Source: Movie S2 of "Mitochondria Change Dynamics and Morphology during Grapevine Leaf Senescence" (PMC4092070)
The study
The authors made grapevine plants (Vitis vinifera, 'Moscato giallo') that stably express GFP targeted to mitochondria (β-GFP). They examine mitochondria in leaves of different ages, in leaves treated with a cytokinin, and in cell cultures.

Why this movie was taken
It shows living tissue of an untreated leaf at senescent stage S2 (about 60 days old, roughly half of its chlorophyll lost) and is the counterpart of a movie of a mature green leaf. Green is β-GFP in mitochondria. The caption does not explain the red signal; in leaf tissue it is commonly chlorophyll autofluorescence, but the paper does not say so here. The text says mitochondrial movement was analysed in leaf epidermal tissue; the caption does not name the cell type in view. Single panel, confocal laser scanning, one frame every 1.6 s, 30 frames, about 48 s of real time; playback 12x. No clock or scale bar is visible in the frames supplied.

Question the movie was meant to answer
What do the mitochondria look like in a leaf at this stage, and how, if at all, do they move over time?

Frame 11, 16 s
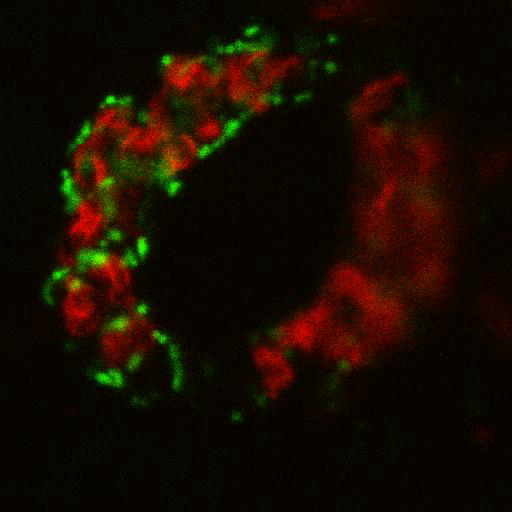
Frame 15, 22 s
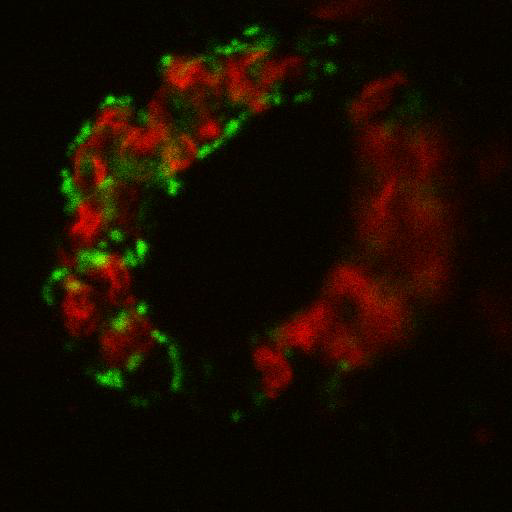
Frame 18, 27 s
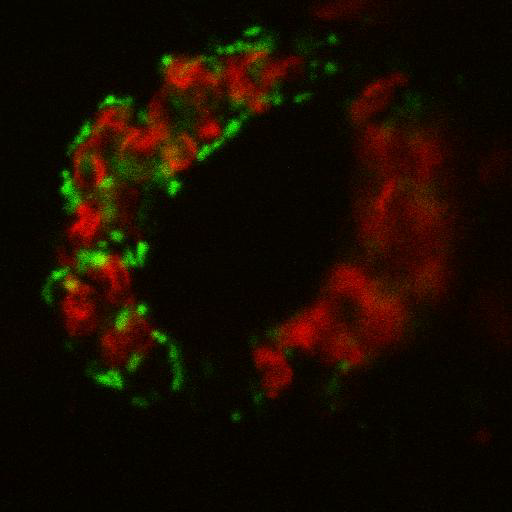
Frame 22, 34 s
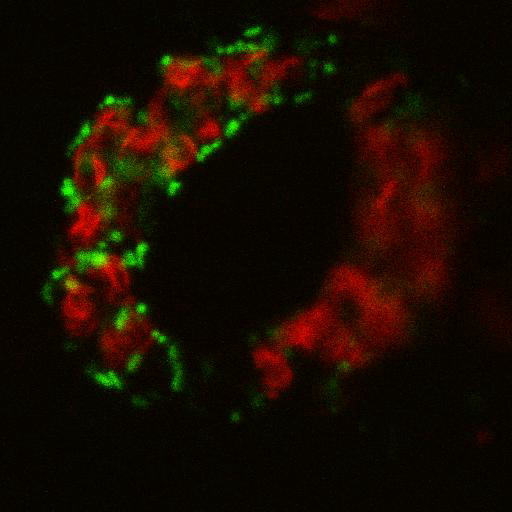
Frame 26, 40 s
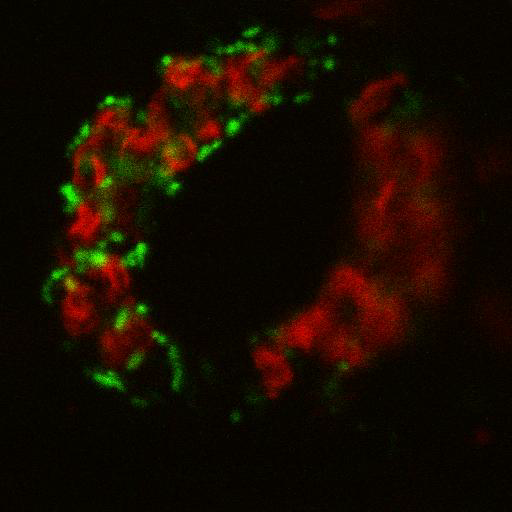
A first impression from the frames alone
Two parked mitochondria pivot into contact, merge in outline and then reshape and tilt as one body. Seen: two separate upright rods at 0-11 s; the outer one tilts from about 13 s and lies against its neighbour by 14 s. The dip between them fills over the next seconds, and they form a wedge at 16-30 s. From about 32 s the joined body thins into a slanted rod with a tapering tail, still joined at 46 s. Known: plant mitochondria fuse and divide, and brief contacts are common. Inference: joint reshaping for about 30 s suggests mechanical coupling, by fusion or a firm tether, more than chance overlap. If so, contact and perhaps fusion can continue in a half-yellowed leaf without transport bringing partners together.

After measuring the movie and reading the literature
Two mitochondria touch, overlap and stay together
In a half-yellowed grapevine leaf, one short mitochondrion swings against its neighbour and the two stay together for at least half a minute, but touching and overlapping explains most of the apparent merging, so fusion is not shown.

The decisive tests for fusion, two-colour exchange and a z-stack, cannot be done on this movie, so the claim is limited to one pair of mitochondria that come together and stay together.

In this S2 leaf, in what looks like a stomatal guard cell (inferred from the ring shape and Figure 3B), two bright mitochondria lie beside the lowest chloroplast of the sharp arc. The outer is a short upright rod, the inner a bent arch. At 13-14 s the rod swings against the arch. The dip between them fills from about 0.3-0.4 of the weaker peak to 0.93-1.0 at 29-40 s, then partly reopens to 0.72-0.83 as a thin tail appears. They form one outline in 21 of 21 frames from 14 s on, although the same threshold also joined them in 5 of the 8 frames before the swing. Drift, repeats and saturation do not explain it.

Does this mean fusion? I took both bodies as they looked before contact, moved and rotated each, and added the images without merging them. That left about 3% of squared signal unexplained from 14 to 26 s and reproduced most of the early filling. Later it fits less well: 4-6% is left, the observed dip is fuller than the model's in several frames, and the arch must be dimmed to about two thirds. Something changes in shape, depth or content. Among four comparison patches, two misfit as much (5-7%) and two much less (1-3%), so this late change is neither unique to the pair nor universal. The arch's tip persists as a spur.

Contact with overlap is my choice at about 60%, fusion about 28%, stacking without contact about 12%. The 15 s delay fits a published fusion sequence.

Filled dips occur elsewhere. A second site in this movie, (140,255), rises from about 0.3 to 0.7-0.87. In the mature leaf, one site goes from 0.66 to a single peak and shows two bodies one frame later. That argues against reading a filled dip as permanent fusion, but could also be brief fusion, and identities there are not certain. No rate was compared between leaf ages.

The source paper measures number, volume and velocity, and follows no pair. Transient fusion, and fusion favoured by low motility, are already published with two colours. What remains new is only the setting, in one unresolved event.

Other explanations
(1) Matrix fusion, complete or transient, about 28%. For: about 15 s from apposition to near-loss of the dip fits the sequence stated in PMC8136767 (about 20 s adjacency, exchange within 3 s); saddle above the additive model in frames 17-25; dimming of the arch. Against: spur and neck persist; early frames need no fusion. Conserved signal is expected either way. Not testable in one colour.
(2) Overlap at different depths without contact, about 12%. For: one plane; additive fit works in frames 10-17; observed peaks within about 10% of the additive model, so peak height does not exclude stacking. Against: they stay together for 32 s while changing orientation. Not testable without z.
(3) Drift, repeated frames or saturation: not supported. Compression and slow focus change were not measured separately.
(4) Firm tether: not tested; joint motion of the two ends was not measured.

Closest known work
Nearest: PMC8196625 (opened, passages): review describing Kaede-labelled onion epidermis, where green and red mitochondria fuse transiently and part, and stating that low motility and clustering favour fusion. Same kind of event, with the two-colour test missing here; not senescent leaf.
PMC8136767 (opened, passages): Arabidopsis hypocotyl encounters; cites about 20 s adjacency before exchange. Same timescale; different tissue.
PMC4585081 (opened, passages): photoconverted mitochondria touch and fuse in low-motility, hypoxic Arabidopsis; seedlings under a coverslip over 30 min elongate, a possible confounder here.
PMC13123921 (opened, passages): 0.014 fusion events per mitochondrion per minute in mock-treated N. benthamiana; mentions Miro1-promoted fusion in guard cells.
PMC4092070 (opened): source.
Left as new: only the setting, one unresolved contact in a half-yellowed grapevine leaf. Searches for senescent-leaf contact or fusion found only the source paper among close matches (titles and abstracts only).

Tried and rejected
Dip filling as proof of fusion: rejected, as two unfused images added together give nearly the same rise to frame 14 and most of it to frame 17. Late reshaping as proof of coupling: not diagnostic, 2 of 4 comparison patches misfit as much. Signal conservation: uninformative. Merge/split counts: rough context only. Generic peak finder: failed on the target in frames 10-26 and at (65,190), and on a second S1 doublet from frame 20 on. First deconvolution script failed on a software argument and was rerun.

